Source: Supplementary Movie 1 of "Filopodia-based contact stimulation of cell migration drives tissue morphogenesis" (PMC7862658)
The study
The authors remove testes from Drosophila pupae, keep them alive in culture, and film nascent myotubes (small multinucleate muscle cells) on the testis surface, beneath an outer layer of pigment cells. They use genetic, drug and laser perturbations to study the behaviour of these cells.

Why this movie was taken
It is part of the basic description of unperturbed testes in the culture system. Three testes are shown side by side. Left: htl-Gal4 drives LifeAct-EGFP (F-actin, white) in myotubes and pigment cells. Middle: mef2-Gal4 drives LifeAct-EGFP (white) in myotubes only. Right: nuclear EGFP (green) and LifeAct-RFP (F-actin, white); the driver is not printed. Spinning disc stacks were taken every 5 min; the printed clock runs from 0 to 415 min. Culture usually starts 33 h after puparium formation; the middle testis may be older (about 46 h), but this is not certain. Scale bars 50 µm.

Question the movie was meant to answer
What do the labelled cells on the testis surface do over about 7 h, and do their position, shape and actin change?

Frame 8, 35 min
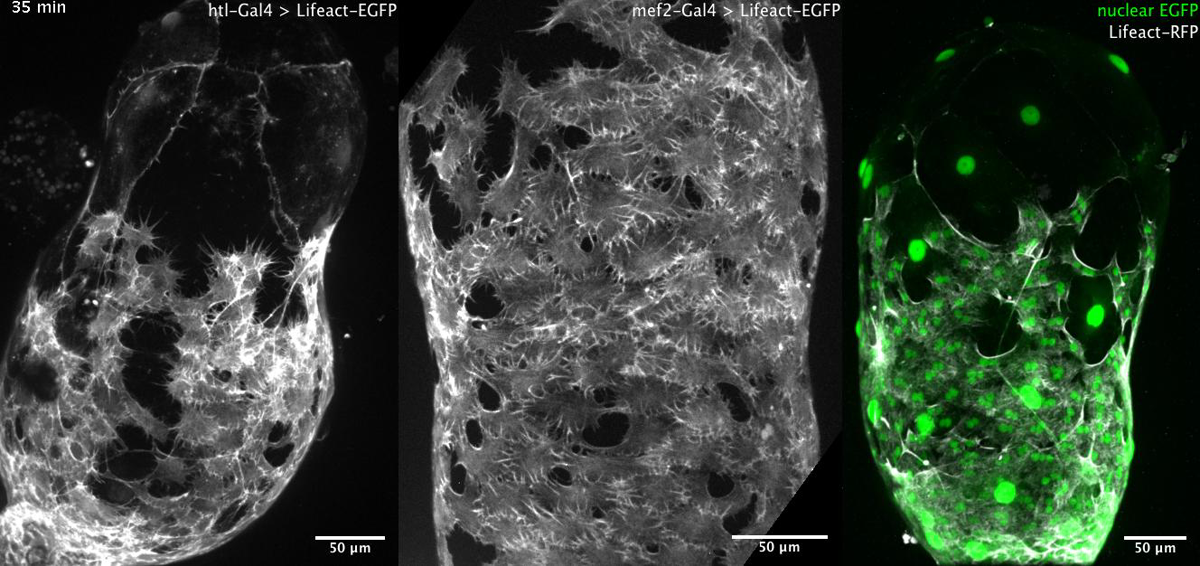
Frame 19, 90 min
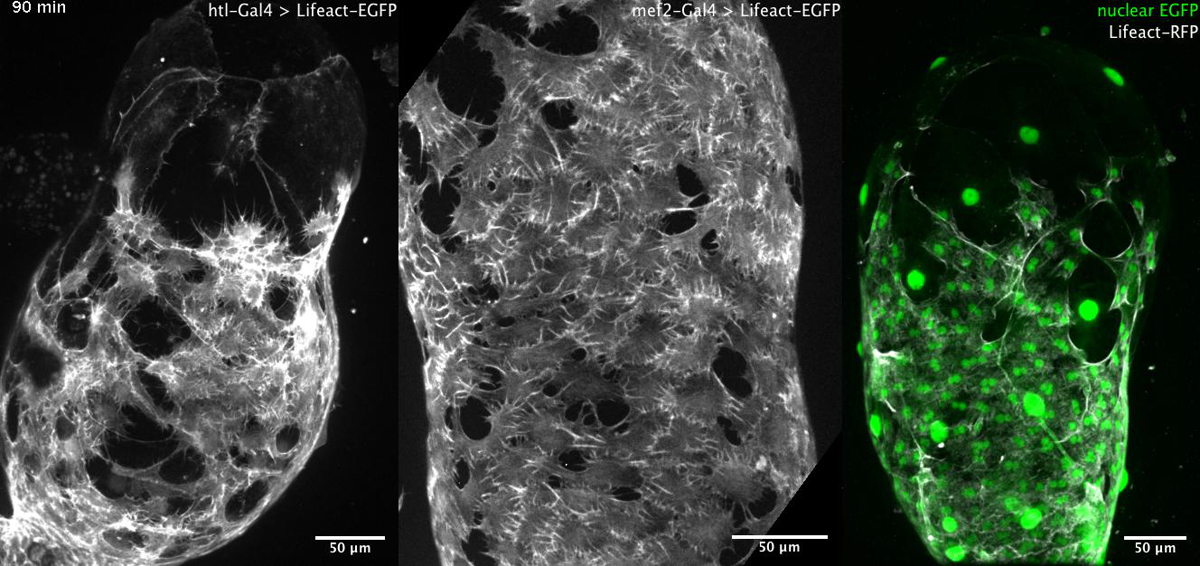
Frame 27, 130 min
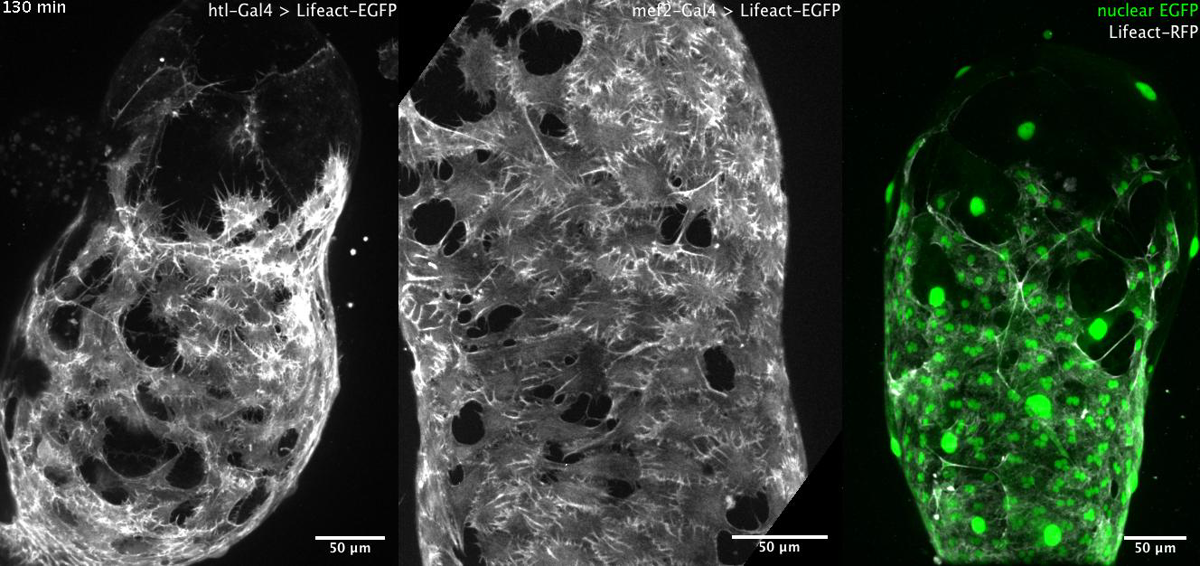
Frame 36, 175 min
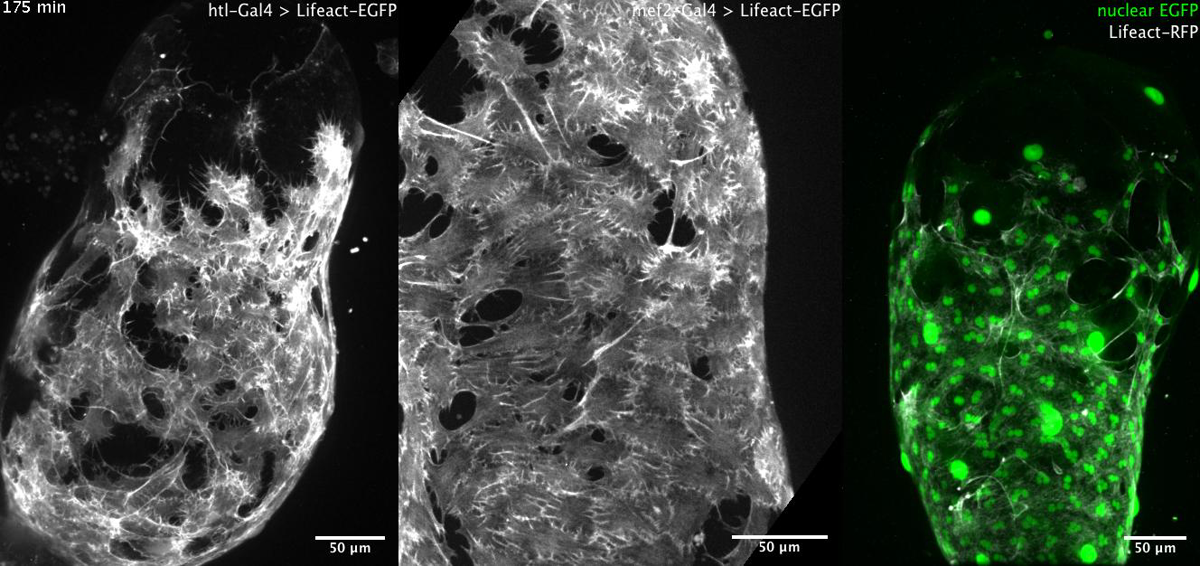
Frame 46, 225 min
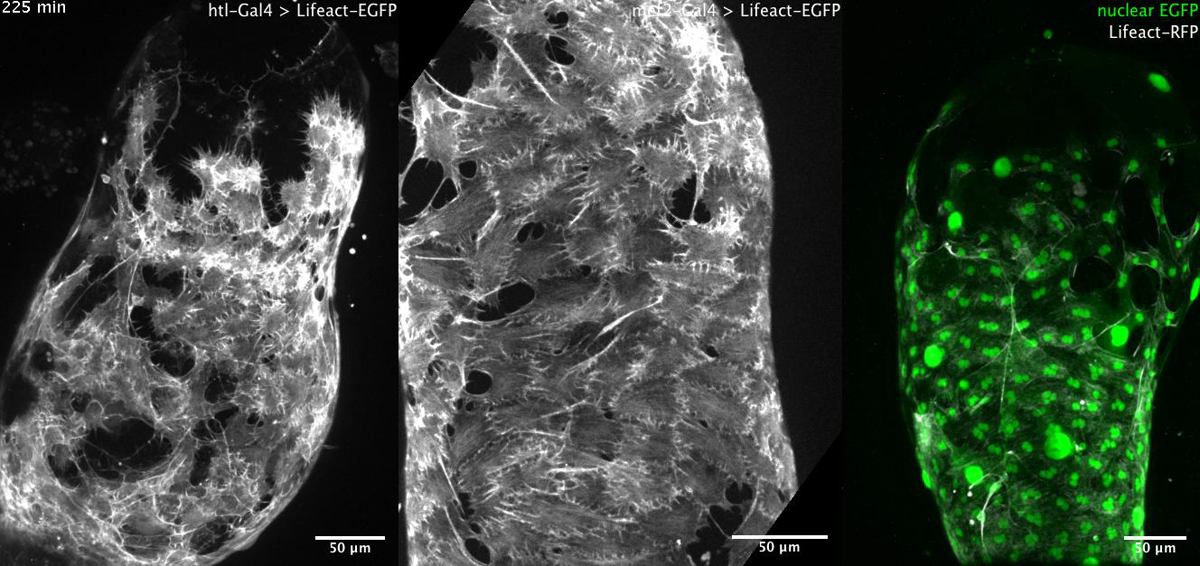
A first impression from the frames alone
The pigment layer slides basally over myotubes going the other way, unevenly and in episodes. Seen and measured in the notes: pigment nuclei move basally while nearby myotube nuclei move tipward. Some pigment nuclei later reverse or pause, then slide again at 375-415 min when myotubes have almost stopped. Established: pigment cells later occupy the seminal vesicle and myotubes spread over the testis. Inference: continued slip without myotube advance suggests the two movements can be uncoupled, with pigment cells moved by their own traction or by a basal pull.

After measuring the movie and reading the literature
Pigment nuclei outrun their cell borders
While muscle cells crawl toward the tip of cultured fly testes, nuclei of the overlying pigment cells move the other way, and in three of the four pigment cells where a border could be compared the nucleus moved farther than the border, so nuclear tracks alone overstate how far the layer slides.

First, the limits. No pigment-only membrane marker, 3D tracking, rotation correction or force test was available, and only four pigment cells allowed a nucleus to be compared with its own border.

The opposite motion of the nuclei is real. In the right testis 6 of 6 fully followed pigment nuclei moved basally by 14 to 100 µm between 35 and 275 min, while 30 myotube nuclei moved a median of 46 µm tipward. Nucleus and nearby myotubes had opposite sign in 19 of 22 local windows; A, B and D give one exception each. Drift and the sideways jump at frame 7-8 cannot do this, although a 15 µm tip shift inflates early speeds. Between 275 and 375 min A, B and C moved tipward. At 375-415 min 3 of 6 nuclei moved 9 to 17 µm basally while myotubes were nearly still; the other three hardly moved. These are individual pauses and reversals, not shared episodes.

Does the layer slide? The nucleus moved farther than its border in 3 of 4 cells. In cell B the nucleus moved 49 µm and the tip-side corner about 23 µm. In a left-testis cell the nucleus moved about 34 µm, while the near end of the border moved about 14 µm basally and the far end slightly tipward. In the top cell of Movie 14 the nucleus moved 129 px and the vertex 20-35 px. Against this, nucleus and border moved together in the neighbouring Movie 14 cell. So the layer does move or deform, but less than the nuclei suggest. Two shared border vertices in the right testis did not move basally after 115 min, including during the late motion, but they are not shown to bound A or D, and V1 tracking slides along its line.

Seen: opposite nuclear motion, and unequal motion of nucleus and border in three cells. Inferred: nuclei displaced within their cells, rather than rotation or projection. Untested: the borders of A, C, D, E, F and G, and every cause, including traction or a basal pull. The late motion shows only that some nuclei can move without simultaneous myotube advance.

The parts of the source paper that I read treat pigment cells as a boundary and track myotubes only; Figs 2-8, including Fig. 5, were not opened because no calls remained. Opposite migration of the two layers is already described in PMC5769643. What may be new is the nucleus-border difference, resting on three cells in three testes, one of them laser-ablated.

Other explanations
(1) The whole pigment layer slides basally (about 25% as main cause). For: all nuclei go basal early; cell B's corner +23 µm; left cell's right border end +14 µm; Movie 14 top-left cell moves as a unit; literature says pigment cells migrate to the seminal vesicle. Against: nucleus exceeds border in 3 of 4 cells; V1/V2 do not move basally after 115 min. (2) Organ rotation, leaning, shortening or projection explains the nucleus-border differences (about 20%). For: tip shift 15 µm, sideways motion of A and D, marked leaning in Movie 14; no rotation correction was possible. Against: opposite signs in 19 of 22 local windows cannot come from rigid motion of a single surface, although this does not exclude it for the nucleus-border differences. (3) Tracking error or lines misidentified as pigment borders (about 5%). For: early automatic tracks swapped A, D, E; border identity of V1/V2 is traced by eye. Against: corrected tracks; lines continuous with polygonal borders in bare areas. Cause, not ranked: push or drag by myotubes, active nuclear positioning, or basal pull. A, B, D moving while myotubes are nearly still argues against a requirement for simultaneous myotube advance, not against a delayed effect.

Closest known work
PMC5769643 (opened, passages) is nearest: myotubes migrate beneath pigment cells onto the testis while pigment cells migrate from the testis onto the seminal vesicle (after Bodenstein 1950, Kozopas 1998; not opened). Same: opposite directions of the two layers, so that part is known. Left as new, if real: the comparison of nucleus with border in the same pigment cells (3 of 4), and the individual reversals. PMC4725342 (opened by keyword only): no 'pigment cell' match. PMC11898445 and PMC7342018: search results only; the first is on myotube migration and mir-276a, the second on mitotic nuclear movement in pseudostratified epithelium.

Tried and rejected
First automatic linking swapped A, D and E with myotube nuclei, replaced in a check. Outline thresholding for organ width failed. Movie 14 tracking after frame 72 and left-nucleus tracking after frame 14 jumped and were not used. Shared, synchronised episodes rejected: nuclei turn at different times. The earlier wording 'largely stationary borders' was withdrawn: borders moved to some degree in all 4 cells, and in 1 of 4 as much as the nucleus.

